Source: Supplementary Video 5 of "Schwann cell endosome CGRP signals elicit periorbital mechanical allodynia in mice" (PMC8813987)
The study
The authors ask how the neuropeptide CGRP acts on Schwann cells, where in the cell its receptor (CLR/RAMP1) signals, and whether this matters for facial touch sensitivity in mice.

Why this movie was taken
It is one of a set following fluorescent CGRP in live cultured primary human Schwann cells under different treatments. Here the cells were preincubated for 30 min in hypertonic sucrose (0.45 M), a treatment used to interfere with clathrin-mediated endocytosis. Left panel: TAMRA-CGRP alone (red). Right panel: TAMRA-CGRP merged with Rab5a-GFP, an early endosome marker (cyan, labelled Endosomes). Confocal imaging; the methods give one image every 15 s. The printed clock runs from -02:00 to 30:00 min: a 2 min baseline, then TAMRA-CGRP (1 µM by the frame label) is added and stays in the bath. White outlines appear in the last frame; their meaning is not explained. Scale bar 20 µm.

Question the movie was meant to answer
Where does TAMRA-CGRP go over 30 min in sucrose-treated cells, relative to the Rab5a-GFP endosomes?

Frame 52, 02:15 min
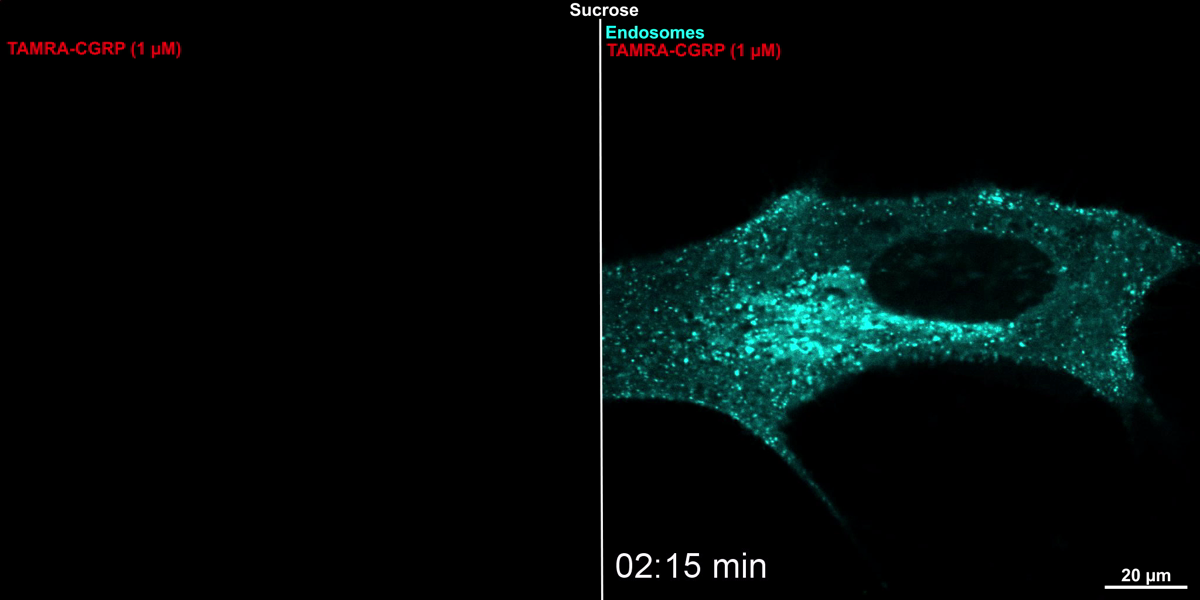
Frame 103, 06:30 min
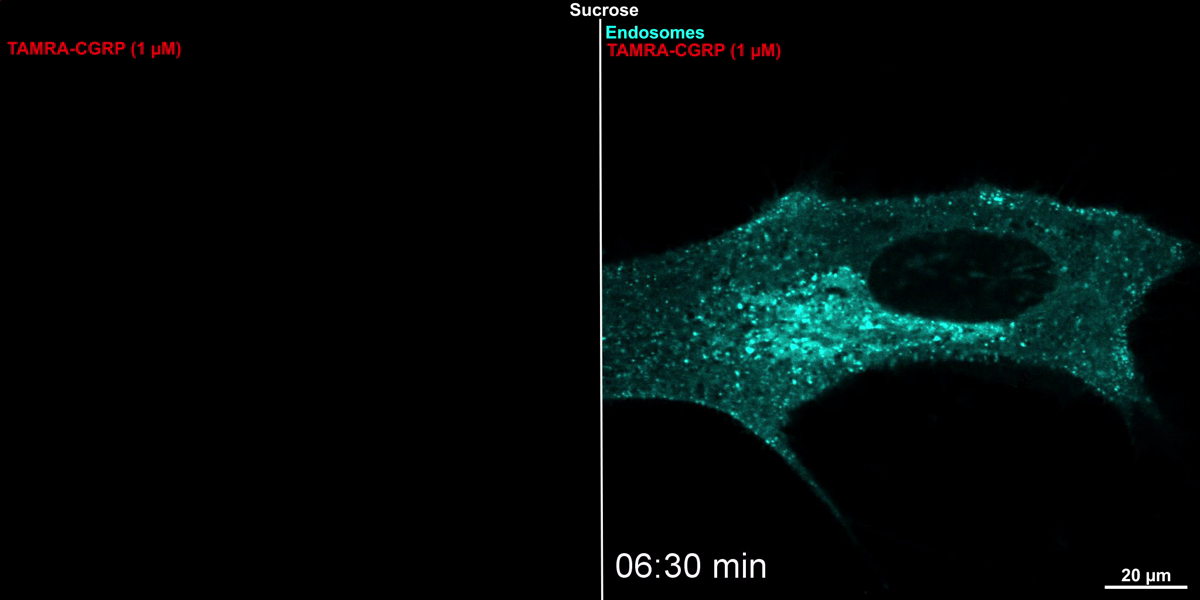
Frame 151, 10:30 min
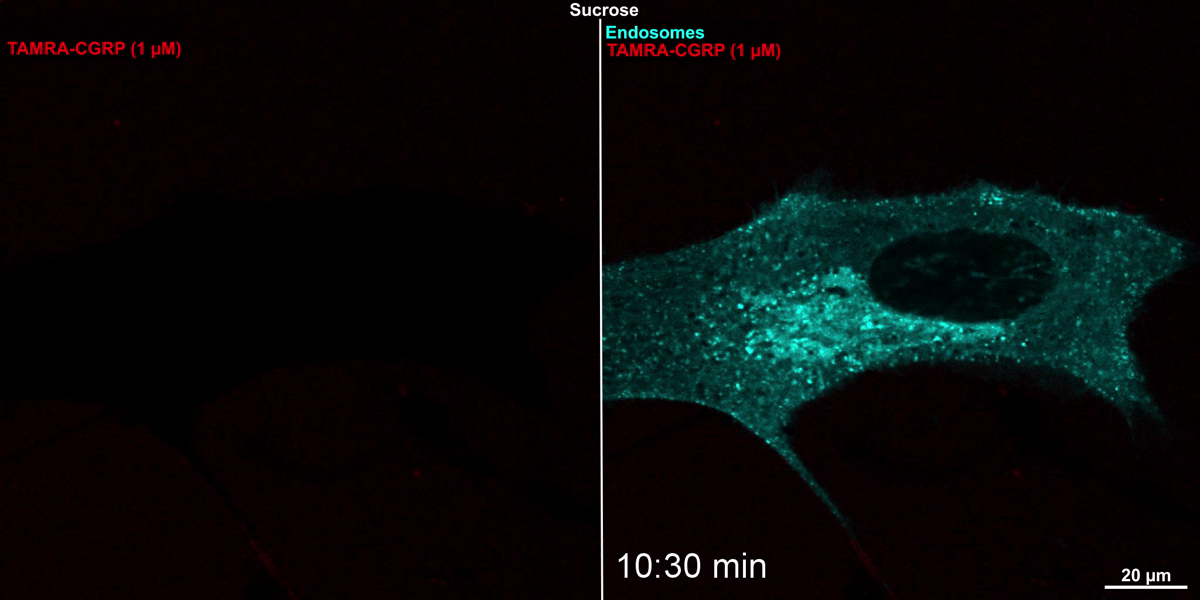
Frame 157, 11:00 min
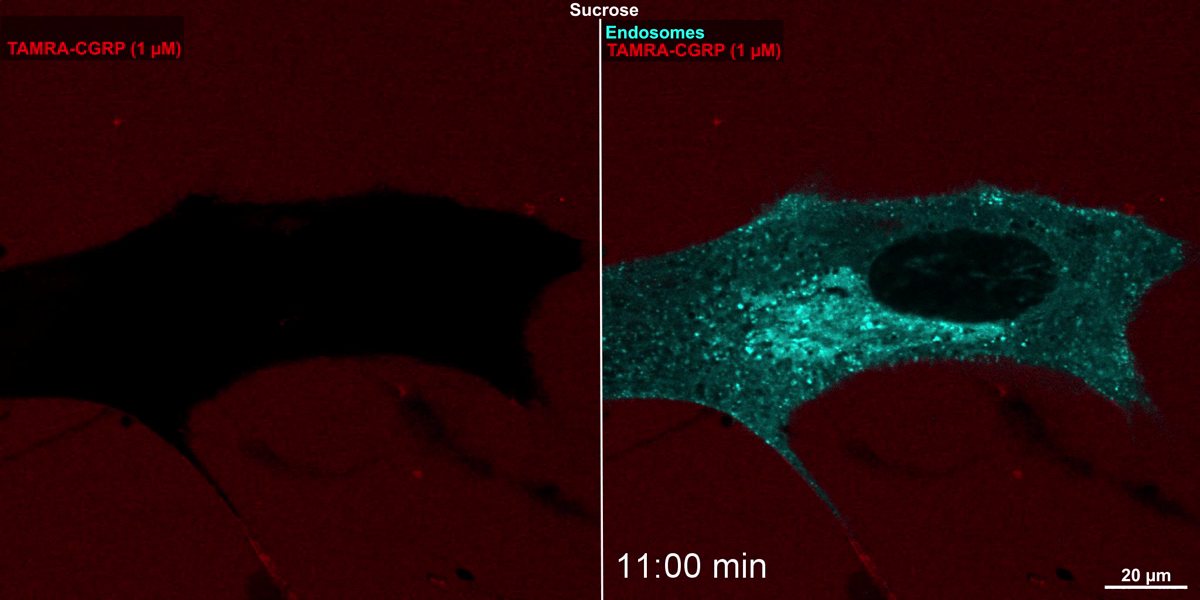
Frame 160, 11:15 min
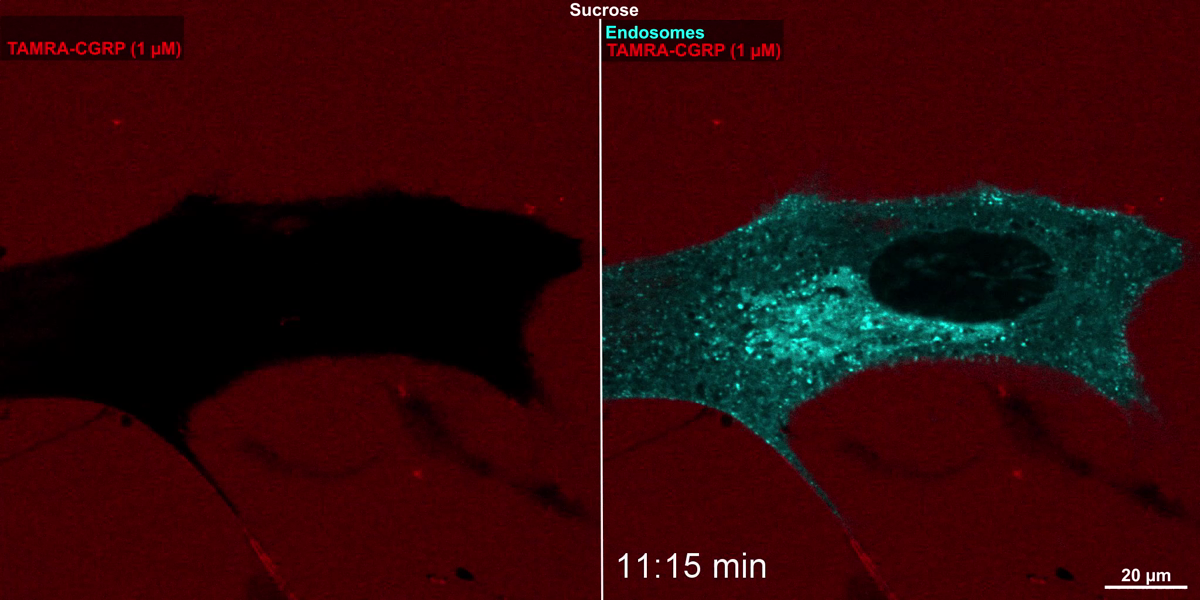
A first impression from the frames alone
CGRP reaches the sucrose-treated cell about ten minutes late, overshoots, then relaxes. Seen: TAMRA is undetectable until about 10:00, appears first on the thin-process side, becomes nearly even by 11:15, peaks near 12:30 and falls by about a third by 14:45. In the vehicle companion movie, peptide is visible by 00:15 (earlier notes). Established: 0.45 M sucrose is denser and more viscous than ordinary buffer, so a lighter peptide stock can layer above it and mix late. Inference: the sucrose may delay peptide delivery as well as block endocytosis. Effective exposure would then be about 19 min, and any comparison at equal clock time would exaggerate the block. Part of the later fall is probably focus.

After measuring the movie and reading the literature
Peptide reaches the sucrose-treated cell ten minutes late
In the one published sucrose movie the glowing peptide reaches the cell about ten minutes after the printed time of addition, while in 4 of 4 companion movies it arrives within half a minute; whether dense sucrose or a late addition caused this cannot be settled from the movie.

First, what cannot be settled: there is one sucrose movie, no raw data and no pipetting log, so the cause of the delay is untested.

What is seen. The movie asks whether hypertonic sucrose keeps CGRP out of Schwann cell endosomes. That needs peptide at the cell, and for ten minutes after its label appears there is none detectable. The medium reads zero to 9:45, brightens first on the thin-process side, reaches half-maximum at 11:00 and peaks near 12:15. This is 1 of 1 sucrose movie. In 4 of 4 companions the medium fills within 15-30 s. Clipping could hide a level up to about 15% of peak, not a normal one. The "overshoot then relax" is not special: 3 of 3 other Rab5a movies peak and fade, ending lower, and the later swings here follow GFP brightness (r=0.87), which points to focus.

Why late? The GFP image jolts at 0:15 and is quiet at 9:30-10:30. That favours peptide added on time and held away by unmixed, dense sucrose. But a jolt that large falls in a random 45 s window 5-9% of the time, Dyngo-4a's own addition barely jolts its image, and the aligned rise matches Dyngo-4a's. Quiet diffusion is excluded, so layering also needs an unseen mixing event. I give layering 50% and late addition or a templated label 38%.

Consequence. This cell had about 20 min of detectable peptide, not 30. The first reader's suggestion that this exaggerates the block is not borne out in this single pair. At 19.75 min, vehicle puncta hold peptide at +7.9 grey over shifted control, +5.3 after extra clipping to match the darker sucrose display; the sucrose interior gives +0.1 (sd 0.19) at similar exposure. My earlier -1.1 was an edge effect. Dyngo-4a gives +1.6 to +1.9 at 20-25 min, so display changes do matter.

In the paper, Methods and Fig. 4 give a 30 min endpoint and no delay. Fig. 5 and Supplementary Fig. 4 do report delayed plasma-membrane signalling in sucrose, discussed as part of the endocytosis experiments. Slow delivery could contribute, but those assays show an immediate partial response, so I put this at 20%. The review I opened and ten title/abstract searches did not show this confound.

Verdict: real in the pixels, technical rather than biological, and worth one control.

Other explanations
1. Late or second pipetting near 10:00, or a templated clock/label (about 38%). For: t10-t90 (1.25 min) and time to peak (1.75 min) equal Dy4 after aligning to onset; simple. Against: no GFP jolt at 9:30-10:30; slower foot. PS2 and Dy4 show that additions can jolt strongly (PS2 z=4.9) or barely (Dy4 z=1.2-1.5), so absence of a jolt does not exclude this.
2. Slow sub-threshold presence from 0:00 followed by a plume (about 6%): possible up to about 15% of peak.
3. Dead laser/detector or changed display scaling (about 3%): against, a smooth spatially graded rise.
4. Focus unveiling the bath (about 2%): against, GFP stable at onset.
5. Sucrose blocking binding (<1%): does not empty the bath.
Does late arrival explain the block? Not in this pair (1 vehicle, 1 sucrose field). Vehicle red at GFP puncta minus shifted control is +7.9 (sd of control 0.24) at 19.75 min, and +5.3 after clipping a further 10 grey to match the sucrose black level. Sucrose interior, bath excluded, is +0.1 (sd 0.19) at clock 29:30. The earlier sucrose value of -1.1 was inflated by bath at the cell edge. Going against a clean contrast: Dy4, also a blocker, gives +1.6 to +1.9 at 20-25 min and 0.1 at 29:30, and the vehicle movie has no matching delay in display gain.

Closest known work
PMC8813987 (source, opened): nearest. Same: this movie, and slower onset of CGRP signalling in sucrose by BRET/cAMP. Differs: CGRP acts there at once though weakly, and arrival in the bath is never measured. Left as new: only the measured late arrival in this one movie.
PMC10527932 (review, opened): section on hypertonic medium blocking receptor-mediated uptake; the passage returned has nothing on ligand arrival.
PMC9940852 (not opened, listing only): buoyancy instabilities in a light layer over a dense one, in chemical reactors.
PMC6625993 (not opened, listing only): stimulus kinetics at cells must be controlled.
PMC5699040 (tried, not available).
Ten title/abstract searches found no report of sucrose delaying agonist delivery; weak evidence.

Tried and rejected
Quiet diffusion from an upper layer: excluded by rise shape. Spliced or frozen frames: regular triplets. Clipping hiding normal peptide: only a low level could hide. Overshoot as a sucrose effect: present in 3 of 3 other Rab5a movies. Loss of the block at matched exposure: not found, and vehicle uptake still detected after extra clipping. My first sucrose puncta value (-1.1) was an edge artefact; interior value +0.1. A spike-in control in a check drew from vehicle pixels that included bath, gave implausibly high values (17-21), and is not used. GFP jolt as proof of addition time: suggestive only (5-9% by chance).

